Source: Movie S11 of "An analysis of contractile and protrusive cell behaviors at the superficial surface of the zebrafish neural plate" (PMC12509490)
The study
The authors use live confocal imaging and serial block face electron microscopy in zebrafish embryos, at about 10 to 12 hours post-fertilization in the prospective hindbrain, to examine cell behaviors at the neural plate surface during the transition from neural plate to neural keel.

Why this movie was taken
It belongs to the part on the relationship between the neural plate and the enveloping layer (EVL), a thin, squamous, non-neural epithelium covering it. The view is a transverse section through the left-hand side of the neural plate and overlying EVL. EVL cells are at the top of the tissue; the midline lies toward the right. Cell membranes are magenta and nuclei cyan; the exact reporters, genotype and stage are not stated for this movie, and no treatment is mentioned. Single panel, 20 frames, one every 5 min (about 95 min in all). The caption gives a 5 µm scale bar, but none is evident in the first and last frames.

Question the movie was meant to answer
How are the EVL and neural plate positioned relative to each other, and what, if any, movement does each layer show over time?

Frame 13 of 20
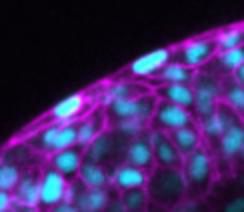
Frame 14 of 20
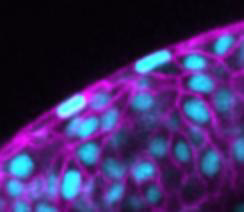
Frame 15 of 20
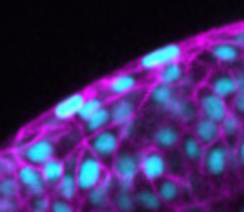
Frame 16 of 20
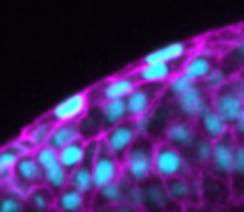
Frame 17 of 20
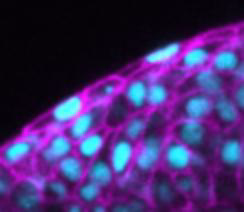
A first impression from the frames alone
The plate cell closest to the stationary EVL is the fastest and seems to accelerate, suggesting the EVL may be a crawling substrate. Seen: a nucleus pressed against the EVL appears in frame 14. Its successive steps grow from about three-quarters of an EVL nuclear length, to about one, to slightly more than one (the last match is probable, not certain). Matched deeper nuclei cover about a third to two-thirds in the same steps. Inference: passive slip with weak drag predicts that cells touching the cover are equal to or slower than those below. Faster movement at the contact would fit active traction on the EVL underside, or strong medial pulling of surface cells. The notes treat the EVL mainly as a weak brake and do not consider it as a substrate. One cell in one section is thin evidence.

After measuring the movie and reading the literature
Neural plate moves fastest just under its cover
In the second half of one movie of one fish embryo, the upper part of the neural plate, just below its nearly still covering layer, moves toward the midline roughly 1.3 to 1.5 times faster than tissue deeper in the plate, but nothing here shows that cells crawl on the cover.

What could not be tested comes first. No force, actin or EVL removal is available here, the layer actually touching the EVL gave no reliable measurement, and three other depth-informative movies show no clear surface excess. The crawling idea is therefore untested, and the motion below belongs to one section of one embryo.

As the zebrafish neural plate closes it slides under a nearly still cover, the EVL. The first reader saw one plate nucleus against the EVL outrun deeper ones. Its steps measure 27, 37 and 42 px, as described. Yet in frame 16 a second flat nucleus lies 5 px from the frame 15 position. One cell may have stayed while another entered the section, so its acceleration is not established.

I then measured the tissue without choosing cells. In frames 11-20 movement falls from 31 px per frame in the upper plate to 20 px deep down. In membranes the upper band is faster than the deep band in 9 of 9 frame pairs; in both channels pooled the topmost band wins only 7 of 9, the next band 9 of 9. Linked nuclei agree: 16 of 19 shallow links exceed the deep median, 27 against 18 px, although one of three linking settings misses significance (p=0.08). Backward pairing gives no difference. Dropping the disputed frames shrinks the gradient to 26 against 19 px but keeps it. Allowing cells to sink does not remove it. It is strong medially and weak laterally. A smaller gradient is already visible in nuclei by frames 6-11. EVL nuclei creep about 2 px per frame, arguing against drift.

The inference to crawling does not follow. A motor at the plate's own surface, with a weakly dragging cover, predicts the same gradient. Published work supplies such a motor: dorsal Myosin-II, inward turning of medial cells, and lateral acceleration, with surface cells tugging on neighbours. Plate protrusions do lie in the EVL interface, so traction is not excluded, but the authors describe and draw them over the next plate cell.

The source paper reports gliding, weak adhesion and protrusions, with no speed-by-depth measurement in the parts I read. The nearest earlier paper shows an immobile EVL and equal plate and mesoderm angular speed; what remains new is a gradient inside the plate, in one movie. A decisive test is 3D imaging at one-minute intervals, before and after local EVL removal or local block of superficial myosin.

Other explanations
1. Crawling on the EVL underside, about 7%. For: upper plate is fastest; lateral plate cells carry medially directed protrusions (Fig 3F, 25 cells of all zones from 3 embryos) that lie in the EVL-plate interface (Fig 8H,I). Against: the authors describe and draw those protrusions as lying over the next plate cell (Fig 3D); the contact band could not be measured; surface pulling predicts the same gradient. The needed test (EVL removal, actin label, 3D tracking) cannot be run on these files.
2. Mismatched or out-of-plane nuclei. About 35% that the single track is wrong at 15->16; about 10% for the gradient, since membranes agree and the disputed nucleus can be masked or its pairs dropped.
3. Deeper tissue held back or turning inward rather than the surface being pulled, about 20%. Allowing depth motion leaves the gradient. Equal plate and mesoderm angular speed is published at 10.5-11.5 hpf; this movie's stage is not stated, so it neither confirms nor excludes this.
4. Drift or roll, under 5%: the EVL is nearly fixed in the same frames and arc-length coordinates absorb rotation.

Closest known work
Nearest, PMC4022452 (opened by passages): same transverse view; EVL nuclei immobile; plate and subjacent mesoderm at near-identical angular speed (0.098 v 0.099 degrees/min, 10.5-11.5 hpf, 200 pairs); superficial and deep nuclei keep their layers. Same: still EVL, moving plate. Left as new: a speed gradient within the plate in one movie.
PMC6372647 (opened): transverse tracks; lateral cells accelerate, medial ones turn inward; dorsal Myosin-II. Likely cause; speed is split medial v lateral, not by depth, in the parts read.
PMC12227548 (opened by passages): anterior plate flow model during gastrulation with fitted EVL friction; not a traction surface.
PMC10659374 (opened with a word search, no match).
PMC3008747 (search result only, not opened).
PMC12509490, the source, opened.

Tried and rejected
Single-nucleus track as proof: ambiguous at 15->16. Contact band 10-18 px: no reliable lag. Single-pair lags: near the null range, so counted or pooled only. 'Gradient absent early': withdrawn, since nuclear links show a smaller one in frames 6-11; frames 1-5 show none in pooled channels (12/13/14/13/14), while membranes alone give an unreliable 39 in one band. Integer-pixel S6 analysis: too coarse, redone sub-pixel. Membrane tilt: superficial ends lean medially in frames 15-20, but frames 1-3 do too at low coherence, so it is not proof. Physical speed not given: no visible scale bar.

